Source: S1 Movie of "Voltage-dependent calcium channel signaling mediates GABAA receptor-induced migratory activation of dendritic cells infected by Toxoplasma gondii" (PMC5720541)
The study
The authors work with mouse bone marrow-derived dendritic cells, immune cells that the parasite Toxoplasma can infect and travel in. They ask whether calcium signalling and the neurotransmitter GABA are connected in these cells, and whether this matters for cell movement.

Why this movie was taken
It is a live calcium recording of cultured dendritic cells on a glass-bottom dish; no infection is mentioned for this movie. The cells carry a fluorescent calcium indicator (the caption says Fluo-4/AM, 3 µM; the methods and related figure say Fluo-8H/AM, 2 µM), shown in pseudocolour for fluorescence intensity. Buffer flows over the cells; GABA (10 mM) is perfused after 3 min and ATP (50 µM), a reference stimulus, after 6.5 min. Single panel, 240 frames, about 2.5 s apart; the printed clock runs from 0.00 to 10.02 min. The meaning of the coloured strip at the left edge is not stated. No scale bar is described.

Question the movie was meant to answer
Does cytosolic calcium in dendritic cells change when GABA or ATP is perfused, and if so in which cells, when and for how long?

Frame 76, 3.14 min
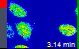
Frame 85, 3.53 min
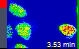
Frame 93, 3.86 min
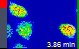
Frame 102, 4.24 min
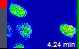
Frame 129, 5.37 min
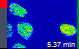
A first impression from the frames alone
Both solution switches show a small early phase and a larger phase about half a minute later. Seen: near the nominal GABA switch the opposite-edge cell (2.93 min), the middle cell (about 2.95 min) and the partial cell below (3.14 min) brighten; the isolated, edge and upper cells start at 3.48 to 3.56 min. Near the nominal ATP switch the edge neighbour pulses and the isolated, middle and upper cells begin modest rises at about 6.5 to 6.6 min; all cells jump at 6.93 to 6.97 min. Inference: if agonist takes about half a minute to arrive, the early phase would reflect something else, such as a pressure or flow pulse, a dilute leading edge or clearance of cell-released ATP. Established: mechanical stimulation can raise calcium in many cells, directly or through ATP release. This matters because the late GABA phase could share that cause. Against it, the early GABA-side events partly precede 3.0 min, the nominal times may be approximate, and similar rises occur without a switch.

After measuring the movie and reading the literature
Some cells stir before main ATP calcium jump
In one recording, four of six visible dendritic cells began a slow calcium climb about half a minute before their abrupt jump to ATP, while weaker stirring near the GABA switch only partly exceeded the cells' own spontaneous rises, and the cause could not be tested.

The tests that would settle the cause, a tracer dye, sham switches and a block of released ATP or mechanosensitive channels, cannot be run here. There is one movie, six cells (three cut by the frame) and one switch of each kind.

Before ATP, four of six cells (upper, middle, isolated, bottom) climb slowly from about 6.3-6.45 min, then calcium jumps between two frames at 6.93-6.97 min. The left-edge cell pulses separately and the right-edge cell is silent. In four of six cells the rise at 6.5 exceeds that cell's own largest quiet-period rise; the middle cell does not, so three of six both ramp and exceed their own null. As a group, no quiet window matches it, but quiet periods hold only two separate shared runs, and they do include GABA washout.

Near GABA, four of six cells rise early, several before 3.0 min. Three of six exceed their own quiet-period maximum, the isolated cell only marginally; 8% of quiet windows match the group score. So it is borderline rather than absent. Shared rises near 1.4 and 5.6 min without an on-switch, and correlation beyond chance, favour spontaneous activity as the main part. The middle cell peaks at 3.36 min with no later rise, while isolated, upper and left-edge cells start near 3.4. Only the isolated cell clearly shows both phases, so 'two phases' largely describes different cells.

The interpretation needs agonist to take half a minute to arrive. No dead time was found in Methods, and the figures disagree: ATP starts near 6.5 in Fig 2B, 6.2 in Fig 2C, and just before 6:27 in Fig 2A. With the earlier time the ramps could be dilute ATP; with the later time they precede the switch. In the one S2 trace, ATP acts about 5 s after its bar and GABA about half a minute after, which argues against a long dead time as a rule. Against the dilute-edge reading, the jump itself is abrupt. A flow effect is neither required nor excluded. The constant background does not rule out a gain change, being at the colour floor; unequal changes between cells make one unlikely.

Fig 2B and C already plot these ramps and bumps, without comment found in the text read. Calcium oscillations and autocrine ATP signalling in bone marrow dendritic cells are described. What remains is the per-cell timing: a caution that, in this recording, calcium in some cells rises before the main response, and that sham switches are needed.

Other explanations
(a) Flow or pressure pulse at tubing exchange, directly or through released ATP: 0.2 for ATP side, 0.2 for GABA side. For: several cells, before the main responses; bottom and isolated exceed their own null at both switches (2 of 6). Against: only those 2 do; several onsets precede the nominal time; mostly slow ramps. Not excluded, as true switch times are unknown.
(b) Another spontaneous shared rise before ATP: 0.3. For: one switch only and just 2 null shared runs to compare; middle cell within its own range. Against: group score 12.4 v null maximum 6.9; 4 of 6 cells exceed their own null.
(c) Half-minute dead time for the large phases: about 0.4. For: both follow nominal times by about 25-28 s. Against as a general rule: in the single S2 Fig trace, read by eye, ATP acts about 5 s after its bar and GABA about 25-30 s after its bars.
(d) Focus, gain or display artefact: 0.05. No duplicate frames; cells change by different amounts; isolated and upper areas vary little. The constant background is weak evidence because it sits at the colour floor and would hide a multiplicative gain step.
(e) Flow clearing cell-released ATP: 0.05, no evidence.

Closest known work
Nearest opened: PMC5720541 (source): plots the ramps and baseline bumps; differs only in not discussing them. What is left as new is per-cell onsets and comparison with each cell's own quiet-period rises. PMC10511199 (opened, passages): cites IP3-receptor-dependent calcium oscillations in immature bone marrow dendritic cells and an autocrine ATP loop; same cell type, no switch-related phase. PMC1513334 (opened, passages): rapid 20 µM ATP perfusion of murine myeloid dendritic cells gives reproducible transients; no pre-rise in passages read. PMC6190056 (opened, passages): transport of ATP signals and shear in flow devices, endothelial cells. PMC6436472 (opened, passages): authors' review, no timing. Abstract only: PMC6297820 (shear, ATP release and calcium in endothelium), PMC5553643 (mechanical stimulus, ATP waves in microglia), PMC9451538 (Piezo1 in dendritic cells). A further search for the original dendritic-cell oscillation paper did not find it.

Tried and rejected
Splice or duplicate frames: none. Background as a gain control: withdrawn as strong evidence, since it is clipped at the colour floor. Focus shift: unlikely; the middle cell's area grows with brightness but the measure is thresholded. Window length 6-12 frames: ATP result stable, GABA borderline. Fit-window change: onsets move by up to about 0.17 min at ATP (middle) and 0.27 at GABA (isolated), more than the single-fit bootstrap ranges suggested. Left-edge and right-edge ATP fits were poor and not used. My first statement that the GABA phase is no stronger than spontaneous rises was too strong: 3 of 6 cells exceed their own null.

